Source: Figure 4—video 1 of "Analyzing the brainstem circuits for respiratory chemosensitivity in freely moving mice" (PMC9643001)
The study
The authors image calcium in brainstem nuclei of awake, freely moving adult mice, using an implanted GRIN lens (600 µm diameter) and a head-mounted mini-microscope, while inspired CO2 is changed and breathing is recorded in a plethysmography chamber.

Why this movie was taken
It is an example recording from the retrotrapezoid nucleus (RTN) of a C57BL/6 mouse. AAV9 with a synapsin promoter drives GCaMP6s in neurons (brighter when calcium rises). Top right: fluorescence, shown in grey, with three manually drawn regions in yellow; the full image is 824 x 650 µm, and "MC" in the label probably means motion-corrected. Top left: fluorescence traces of regions C04, C06 and C07. Bottom left: inspired CO2 (%) and the breathing trace. Bottom right: a synchronised video, apparently of the mouse in the chamber. The protocol is room air (0% CO2), about 3 min each of 3% and 6% CO2, then 0% again. Trace axes run to nearly 800, probably seconds; a red line marks playback position.

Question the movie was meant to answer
What is the calcium activity of these RTN neurons before, during and after raised CO2, and does it relate to the CO2 level?

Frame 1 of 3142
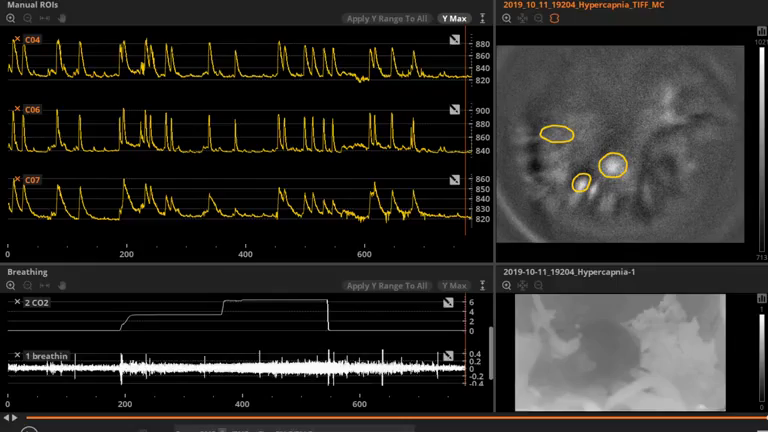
The retrotrapezoid nucleus lies near the ventral surface of the medulla, and other work shows that many of its Phox2b-expressing glutamatergic neurons sense CO2-driven acidification. They do so through the proton receptor GPR4 and the potassium channel TASK-2 (PMC11376338), with likely help from astrocytes and other inputs, and they excite the respiratory network so that ventilation clears CO2. Here the synapsin promoter puts GCaMP6s in neurons generally, so the three outlined cells need not be chemosensors. The experiment asks whether their calcium follows 3% and then 6% CO2.

The playback line sits at the end of the record, so the mouse is back in room air and all three traces lie near baseline there. Yet the round and small outlined cells glow far above their surroundings, as cells in a calcium transient would, so this image probably does not show the state plotted under the line.

The full traces already show fast-rising, slowly decaying calcium transients before CO2 rises, in both CO2 steps and after washout, with no obvious sustained, graded rise. Breathing excursions, by contrast, widen toward the end of 6% and then shrink. The transients nearly coincide across cells, which suggests shared, perhaps behaviour-related, input, although shared out-of-focus fluorescence or residual movement could also contribute.

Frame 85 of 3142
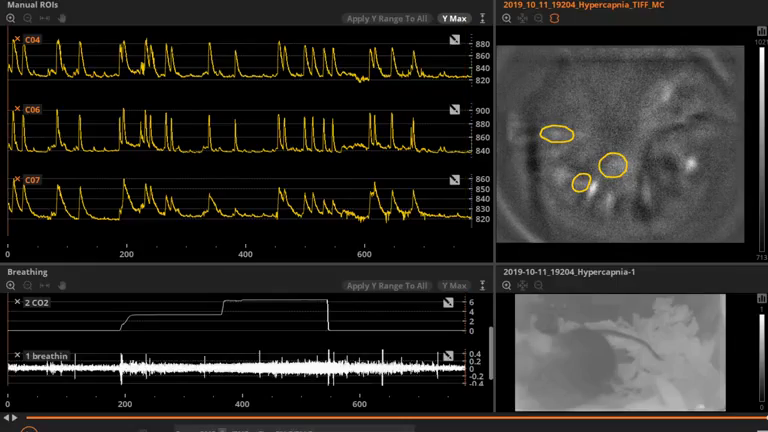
The mouse is breathing room air at the start of the protocol, and the three outlined neurons are in a low-calcium state just before their first transients. Playback has jumped from the end of the record to the beginning, so the fall in their fluorescence is not a response to CO2 washout. The round and small cells, which were bright, now barely stand out from the surrounding tissue.

Meanwhile, an unoutlined cell beside the small outlined one remains bright, and another across the field has become bright. Calcium is therefore not uniform across the population, and a field-wide brightness change cannot explain this pattern, although local movement or focus could contribute. The mouse's changed posture, with its tail now in view, fits free movement, but one frame cannot link behaviour to these cells.

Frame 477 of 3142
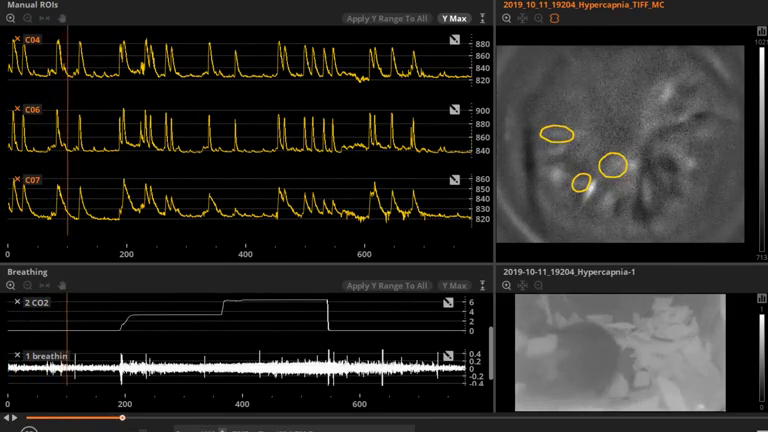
The outlined neurons fire calcium transients while the mouse still breathes room air, so raised CO2 is not needed to trigger them. They flare near 9, 27 and 83 s and fade by 100 s. The image brightness of each cell follows one trace: the round cell is C06, the small one C04 and the oval one C07. The oval cell rises each time too, less strongly and with the slowest decay, which fits a brief burst of firing followed by slow calcium clearance and GCaMP6s unbinding.

The mouse is almost motionless through the first two transients, so gross movement is not needed. The third coincides with a shift of its body and tail, so arousal or movement-related input may still act at times. The lens-edge band takes on the same beaded pattern in the motionless bursts, so that pattern need not mean gross tissue displacement and may be light from other active cells.

The bursts extend beyond the outlined cells, because an unoutlined neuron across the field, about 250 µm from the round cell, flares with each one. The small cell's bright neighbour does not surge with them. A second distant cell, bright at the start, simply fades over the first minute, and two neurons near the lens edge brighten near 91 s, as the outlined cells dim and the mouse moves. Different subsets are thus active at different times.

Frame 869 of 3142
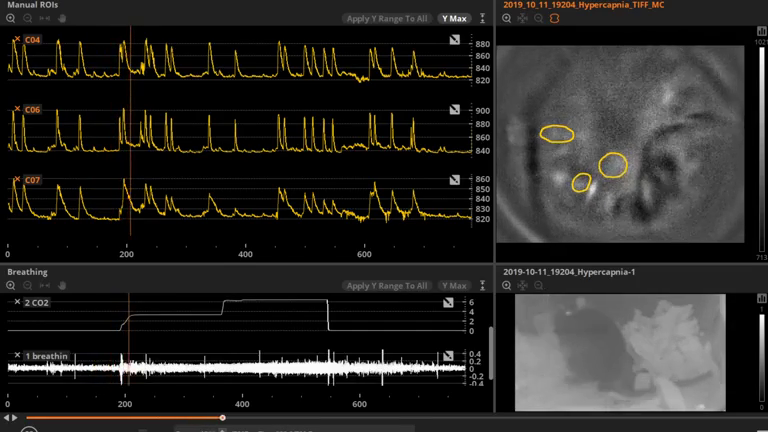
Around CO2 arrival the outlined neurons fire two brief bursts, not a sustained rise. After an isolated transient near 122 s in room air, they stay quiet for about a minute. Near 188 s, before the CO2 trace climbs, the round and small cells flare while the oval one barely rises. They dip, and near 195 s, with CO2 at only about 1%, all three flare together, the oval cell now giving one of its largest responses. By 206 s CO2 is near 3%, yet the round and small cells have faded and only the slow oval cell, C07, is clearly still decaying. The oval cell's changing share shows that it does not merely copy its neighbours.

Both onsets are early for acidification of the medulla, since inhaled CO2 must first raise arterial and tissue CO2. Arousal by the gas switch, or chance, is at least as likely. A large breathing-trace excursion falls between the bursts, near 194 s, possibly from movement, sniffing or chamber pressure.

The mouse is motionless at the 122 s transient and at the 188 s flare and starts to reposition only afterward, just before the second flare. Gross movement is therefore not required, though it could have helped trigger the second burst. Shadows deepen as it moves, so displacement may affect later brightness.

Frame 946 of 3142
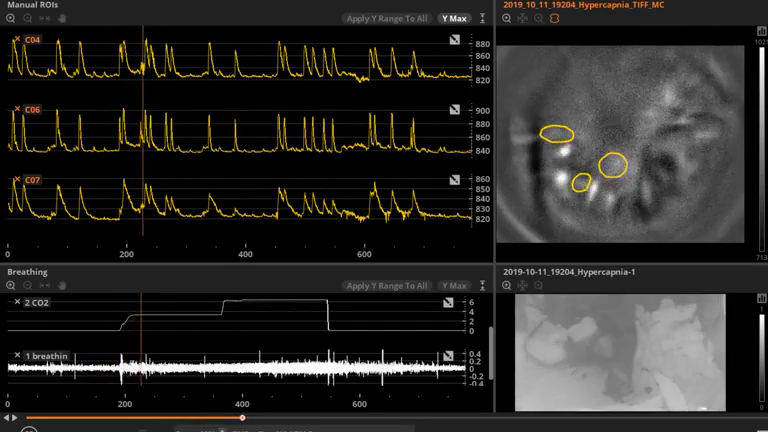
Within about half a minute of CO2 reaching the chamber, a different subset of neurons becomes active while the three outlined cells stay largely quiet. Until about 222 s the outlined cells remain dim, and C07 decays. Near 224 s the round cell fires a partial transient, a little over half its usual height on its trace and weaker in the other two. By 227 s two unoutlined neurons, one beside the oval cell and one beside the small cell, light up strongly. The round cell's partial transient comes first and lies apart from them, so spillover from these neighbours is an unlikely source.

Enough time has passed for inhaled CO2 to begin acidifying the medulla, so chemosensory drive is possible, but a sudden flare under nearly constant CO2 does not show a graded response. Breathing excursions are already roughly twice as wide as in the resting mouse before CO2, though its movement must account for part of that.

The mouse repositions repeatedly throughout, yet the outlined cells respond little, so gross movement is not a sufficient trigger. The lens-edge shadow deepens and the tissue looks crisper with the flare, so displacement or focus may contribute, but the small cell's neighbour was already faintly visible and brightens in place, favouring a real calcium rise there.

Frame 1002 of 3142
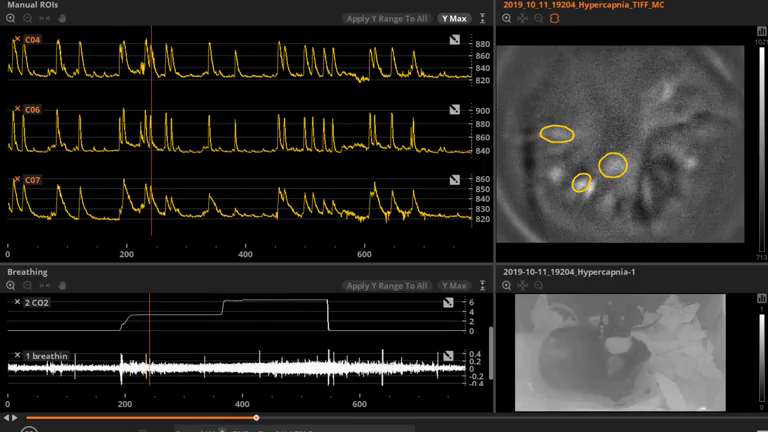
The outlined neurons now fire two bursts in quick succession while CO2 stays near 3%. As the neighbours that flared first fade, the small and round outlined cells brighten at about 232 s, and the oval cell rises more modestly. Their signal falls, then all three flare again near 240 s, with the oval cell's second rise starting before its first has cleared. The round cell dims fastest after each peak, so the small cell still looks bright at 242 s.

Activity thus passes from one subset to another within seconds. The neighbour beside the small cell fades over about 10 s from its peak, while the cell beside the oval one drops faster, so calcium clearance fits the first better than the second. Cells next to a flaring one also look dimmer because the image is background-subtracted, so part of this hand-over may be apparent. The lens-edge shadow is lighter by the second flare, so it does not consistently track these transients.

Inhaled CO2 may have raised excitability, but similar bursts occurred in room air and a steady stimulus does not explain their timing. Both flares accompany repositioning, and a large breathing excursion falls between them near 235 s, so behaviour-related input remains possible. However, the mouse also turns between the flares while the cells are fading.

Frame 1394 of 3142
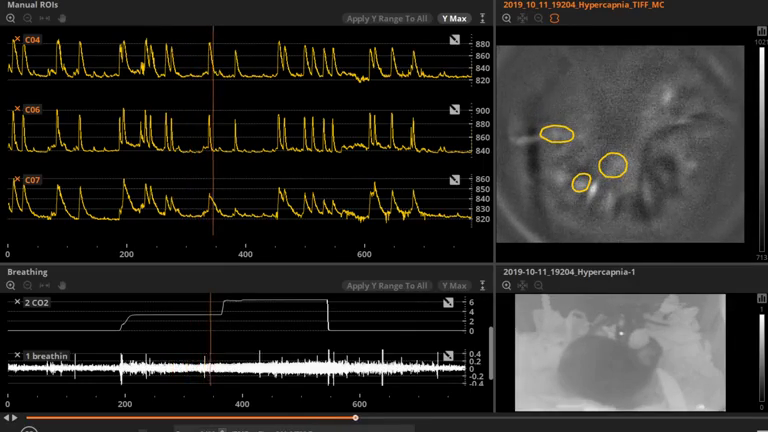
The outlined neurons fall silent for about a minute although CO2 holds near 3%, so a steady stimulus does not keep them firing. They first fire another close pair of transients near 267 and 276 s. All three then stay near baseline, apart from the slow decay of the oval cell, C07, until one burst near 339 s. By 346 s the small and round cells are already dim again, while the oval cell is still falling.

During this silence an unoutlined neuron across the field brightens abruptly near 286 s and fades slowly over the next 40 s, while the mouse makes only small movements. The small cell's unoutlined neighbour stays bright throughout. Low calcium is therefore not field-wide, but neither cell need be responding to CO2: the neighbour was equally bright in room air, and a brief flare does not follow a steady stimulus.

The mouse keeps nearly the same curled posture from about 277 to 329 s, and in this rest its breathing excursions are still somewhat wider than when it rested in room air, as expected of 3% CO2. Breathing can thus be stimulated while these three cells are silent. The 267 and 339 s bursts fall near repositioning and the 276 s burst as movement subsides, which leaves room for behaviour-linked, perhaps arousal, input.

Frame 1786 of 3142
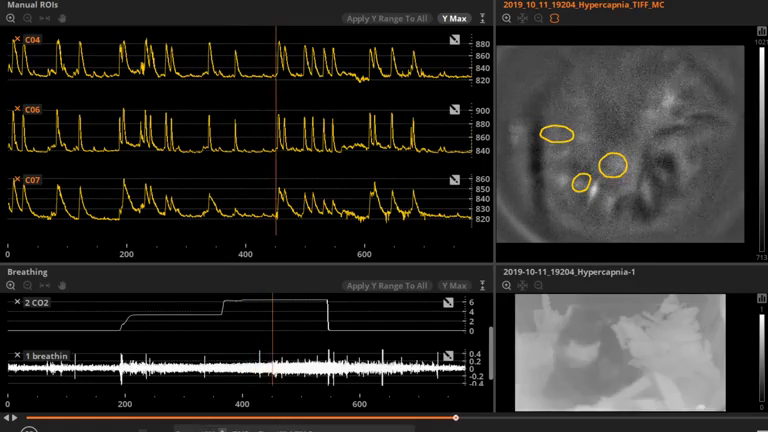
The mouse breathes more strongly in 6% CO2 while the three outlined neurons stay mostly silent, so sustained calcium in these cells is not needed for the ventilatory response. Inspired CO2 jumps from about 3% to 6% near 365 s, and the breathing excursions gradually widen. Yet the outlined cells fire only one brief transient, near 384 s, weak in C07, and then rest near baseline until the playback line at about 450 s. Other RTN neurons, other central chemosensors or the carotid bodies probably carry the drive, though sparse firing could escape GCaMP6s.

The single transient comes late enough for CO2 to have acidified the medulla, but the cells fall quiet while the stimulus persists. The mouse appears curled in the same posture before and after it, so gross repositioning is not required. The mouse does reposition by 450 s, just before the next burst on the traces. The small cell's neighbour stays bright across both CO2 levels, so its calcium does not visibly track CO2 either.

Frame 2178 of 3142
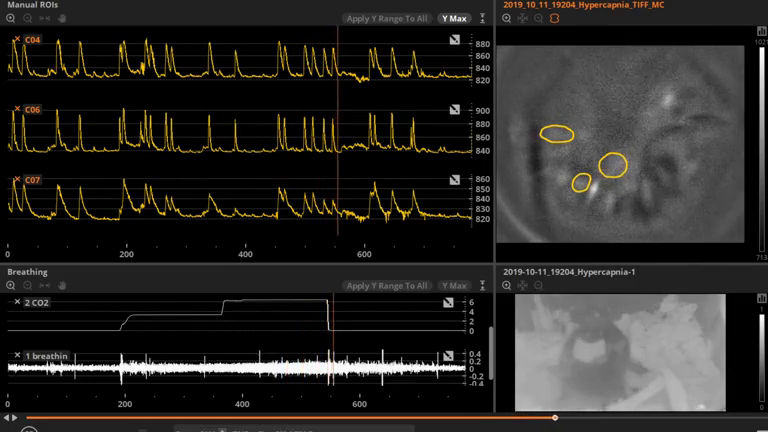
Late in 6% CO2 the outlined neurons become active again, firing six transients between about 456 and 547 s. Their earlier silence was therefore a pause, not lasting adaptation. The round and small cells flare strongly each time, the round one fading faster. The oval cell, C07, joins in, but its rises shrink to roughly half over the run, while the other two keep most of their height. An unoutlined neuron across the field flares with each burst, and the small cell's neighbour stays bright throughout. The last four transients come roughly every 16 s.

Breathing excursions were already wide before this run, so these transients cannot have initiated the stronger breathing. Slow acidification may have raised excitability, yet 6% brings no more transients than 3%, about seven in each step against four in room air. The mouse now repositions repeatedly, so arousal, perhaps caused by the CO2 itself, could pace the bursts.

The final transient falls around the switch to room air, along with large breathing-trace excursions. As at CO2 onset, that is too early for a change in medullary pH, so the gas switch or movement could be responsible. By 555 s the cells are dim, but breathing remains wide, probably because stored CO2 is still clearing.

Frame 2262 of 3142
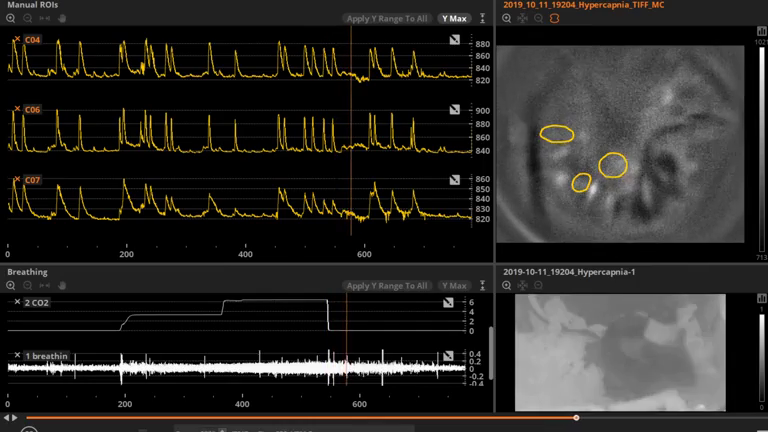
The outlined neurons stay quiet for the first half minute of room air while the mouse is highly active, so vigorous movement alone does not trigger their bursts. From about 562 to 577 s the mouse turns and changes posture repeatedly, yet no transient appears in any trace, which weakens the movement explanation I revived earlier. Arousal could still contribute, since it need not follow gross movement.

Breathing excursions remain wider than before CO2 although inspired CO2 is zero. Residual CO2 and short-term persistence of respiratory drive could sustain them, and activity or sniffing could add to them. Either way, they again do not need large calcium transients in these cells.

An unoutlined cell on the far side of the small outlined cell from its bright neighbour brightens after the mouse starts moving. The lens-edge shadows deepen at the same time, so displacement or focus may explain part of this. C06's slightly raised baseline while C04 stays flat is probably similar drift, not a chemosensory response.

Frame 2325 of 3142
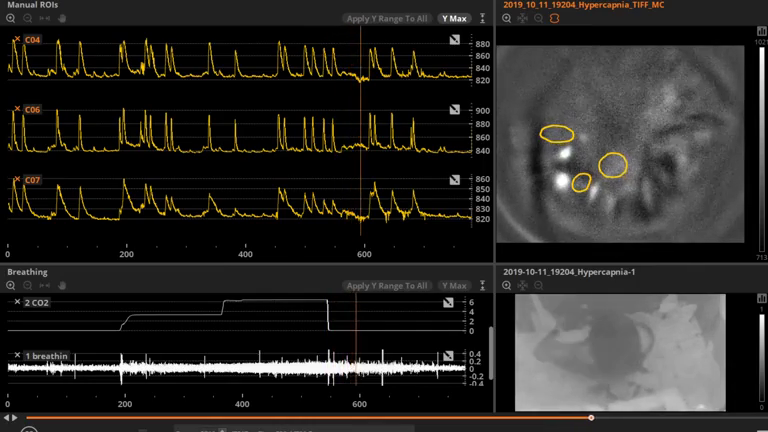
Two unoutlined neurons become strongly active in room air while the outlined three stay silent, so the active set shifts again without any change in inspired CO2. One is the cell on the far side of the small outlined cell, and the other lies between that cell and the oval one. Both brighten over several seconds from about 580 s, are intense by 588 s, and still hold at 593 s. That course suggests continued firing rather than a single brief burst.

The tissue came into sharper focus when the mouse began moving near 563 s, but its sharpness hardly changes as these cells climb after 580 s. This favours real calcium rises over displacement, which I had emphasised for the first cell, although the lens-edge shadow is at its deepest and may add to them. The small cell's usual neighbour stays bright or brightens slightly. C04, the small cell's own trace, dips slightly, probably because background subtraction next to a very bright cell lowers it, rather than through inhibition.

The mouse has stopped its large turns and mostly shifts its head, so the activity builds as gross movement eases. It comes over 30 s after CO2 ended, so release from CO2-related inhibition is possible, but so is unrelated behavioural input. Breathing remains wide.

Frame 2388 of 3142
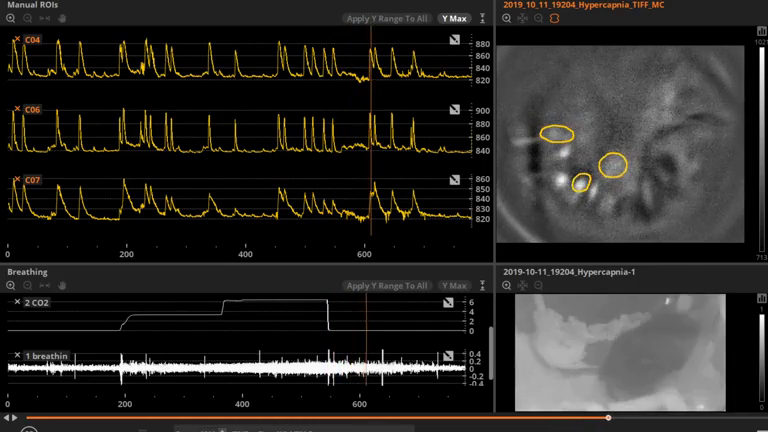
The outlined neurons end about a minute of silence with a new burst in room air, more than 60 s after CO2 was removed, so their reactivation needs no ongoing inhaled CO2. By about 608 s the round cell flares and the small one brightens, and the oval cell rises as well. Three seconds later the round cell has largely faded while the small one is still bright. The round cell also faded first in earlier bursts, so this reflects different firing or calcium kinetics under a common input and argues against one shared artefact. An unoutlined neuron across the field flares with them.

The two unoutlined neurons that had been strongly active are past their peak but still very bright when the burst starts, and dim mainly afterward. The two subsets therefore overlap, and activity in one does not silence the other.

The mouse turns repeatedly from about 599 s, but the outlined cells flare only once it stretches out toward the chamber edge. Exploration or arousal could therefore be the trigger, rather than turning itself. The lens-edge pattern changes and a streak appears beside the oval cell, so displacement may add to the signal. Breathing excursions show no matching abrupt increase.

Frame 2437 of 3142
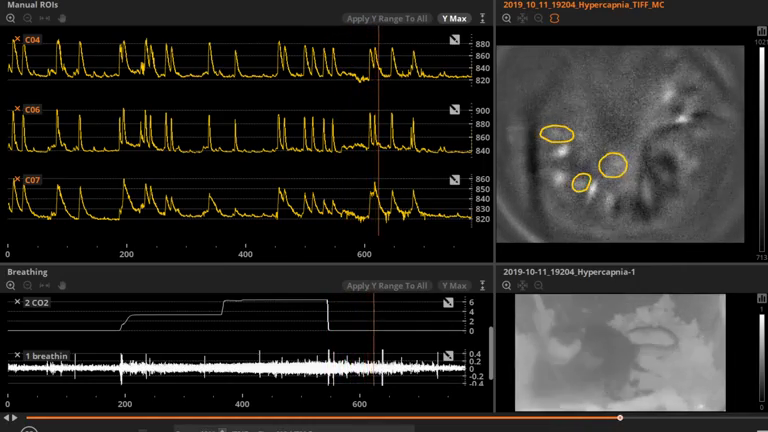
The outlined neurons fire a second burst about 8 s after the first, still in room air, and then fall quiet, making another close pair like those seen in 3% CO2. The small cell has dimmed by about 615 s, then it and the round cell flare together near 617 s and fade by 622 s. The oval cell, C07, adds a second rise before its first has decayed, so its second peak is the higher one, probably because it builds on calcium or GCaMP6s signal left from the first.

Other neurons follow different schedules. The far-side neighbour keeps fading from its earlier activity, while the cell between it and the oval one dims and then brightens again by 622 s. Across the field, one neuron lights up near 614 s, before the second burst, and another near 622 s, after it. Shadows around the distant pair also change as the mouse turns, so displacement may contribute there.

The first burst fades while the mouse is still at the chamber edge, and the second comes after it has withdrawn and curled up. Stretching toward the edge is therefore not the specific trigger, though a broader arousal change remains possible. Breathing shows no matching surge.

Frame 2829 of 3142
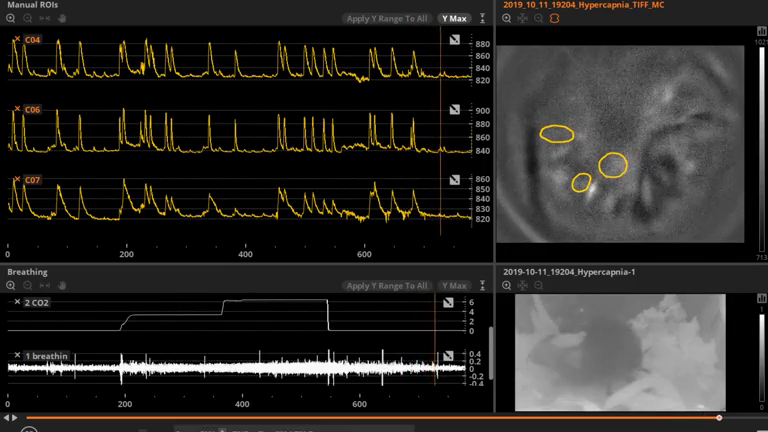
The outlined neurons fire two more transients in room air, near 647 and 682 s, the second preceded about 4 s earlier by a partial one best seen in the round cell, then fall quiet. That makes four main bursts since CO2 was removed, like the four before CO2, against about seven in each CO2 step. CO2 could have raised burst frequency modestly, but the counts are small, 6% added no more than 3%, and bursts cluster irregularly.

Breathing meanwhile settles gradually to narrower excursions, as expected when stored CO2 clears and respiratory drive fades. The cells' calcium does not decline in parallel; it stops between discrete bursts. A large breathing excursion near 639 s precedes the first transient by several seconds, so it is not a simple time-locked partner.

The mouse is active around the 647 s burst but nearly still at the 682 s one, so gross repositioning is again unnecessary. It then curls up as the cells stay silent, which still fits arousal-linked input. One neuron across the field flares on its own near 640 and 668 s, then fades with the small cell's far-side neighbour, while its usual neighbour remains bright.

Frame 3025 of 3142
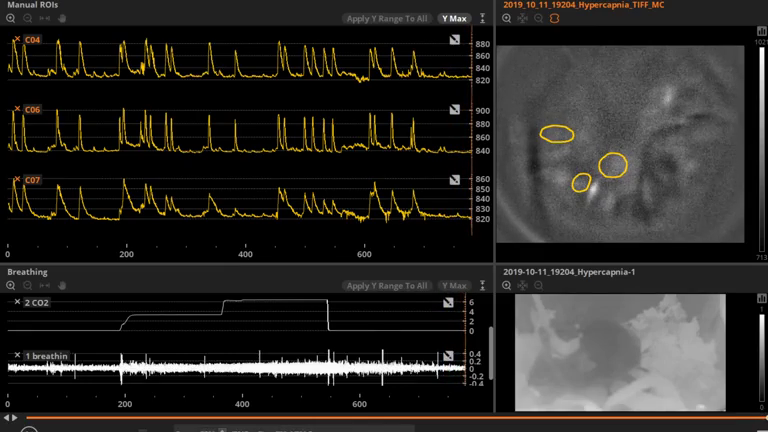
The outlined neurons stay silent while the mouse rests in room air, extending their pause since 682 s to over 90 s. The small bumps in C06 and C07 are far below a burst. The mouse shifts posture around a large breathing excursion near 733 s, then stays curled and almost still, so this movement does not trigger a burst. Prolonged quiet fits falling arousal, but pauses of more than a minute also occurred in room air before CO2 and during 6%, so it needs no special cause.

The rest of the field settles too. The unoutlined neurons near the lens edge that were active after CO2 ended are back to their resting brightness, and none across the field brightens while the mouse rests. The small cell's neighbour stays bright, so low calcium is still not uniform. Breathing excursions are back to about their width before CO2.

With this pause included, bursts average roughly one per minute in room air and just over two during CO2, a clearer difference than my raw counts implied. Excitability may therefore rise, but one trial with irregular clustering, and no increase from 3% to 6%, does not show graded CO2 coding.

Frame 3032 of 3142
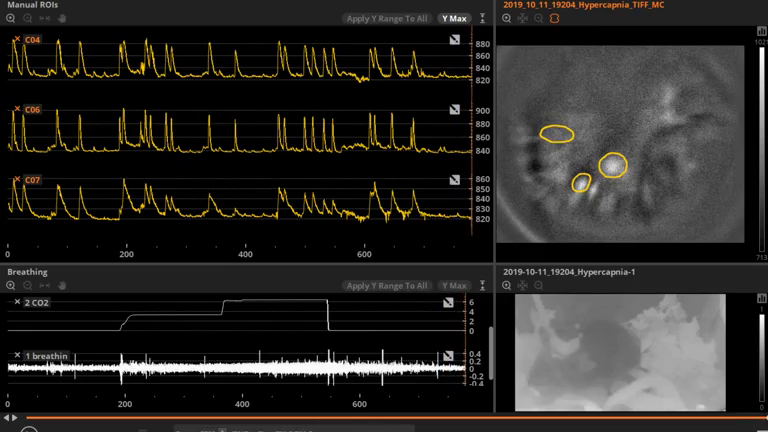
The round and small outlined neurons enter a high-calcium state within about two seconds while the mouse rests motionless in room air, most likely a new burst at the very end of the record. It ends a pause of nearly 100 s and again needs neither gross movement nor raised CO2. The oval cell rises only slightly, as it did at the start of the 188 s burst and in the 384 s burst.

The same wider group joins in: the neuron across the field that flares with every burst brightens, and the lens-edge band takes on the beaded pattern seen in earlier bursts of a still mouse. The tissue outside these active cells keeps the appearance it had in the preceding seconds, so this is probably not an image from another time.

C04, C06 and C07 show no matching rise, probably because the plotted traces stop just short of the last image. A display fault cannot be fully excluded. One more burst in room air does not change the conclusion about CO2: it adds to the evidence that these cells fire without it.

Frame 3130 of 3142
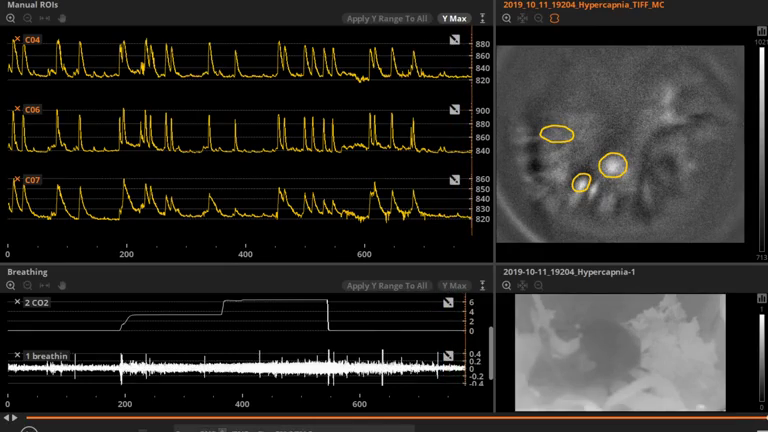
The system shows no new activity here: the recording has been played out and the image is held. The round and small outlined neurons stay equally bright across these frames, whereas their earlier bursts faded within seconds, and the mouse and traces are also unchanged. This is therefore not sustained firing or a prolonged high-calcium state, but a last burst frozen near its peak. How it would have decayed is not recorded.

Across the trial, the outlined neurons fired discrete, nearly synchronous bursts before, during and after raised CO2, and stayed silent for long stretches of 6% while breathing strengthened. The bursts were more frequent in CO2, so acidification or CO2-induced arousal may have raised excitability, but some fell at the gas switches. Their calcium did not track CO2 level, although GCaMP6s could miss modest changes in tonic firing. Synapsin labelling also leaves open whether these cells are chemosensors.

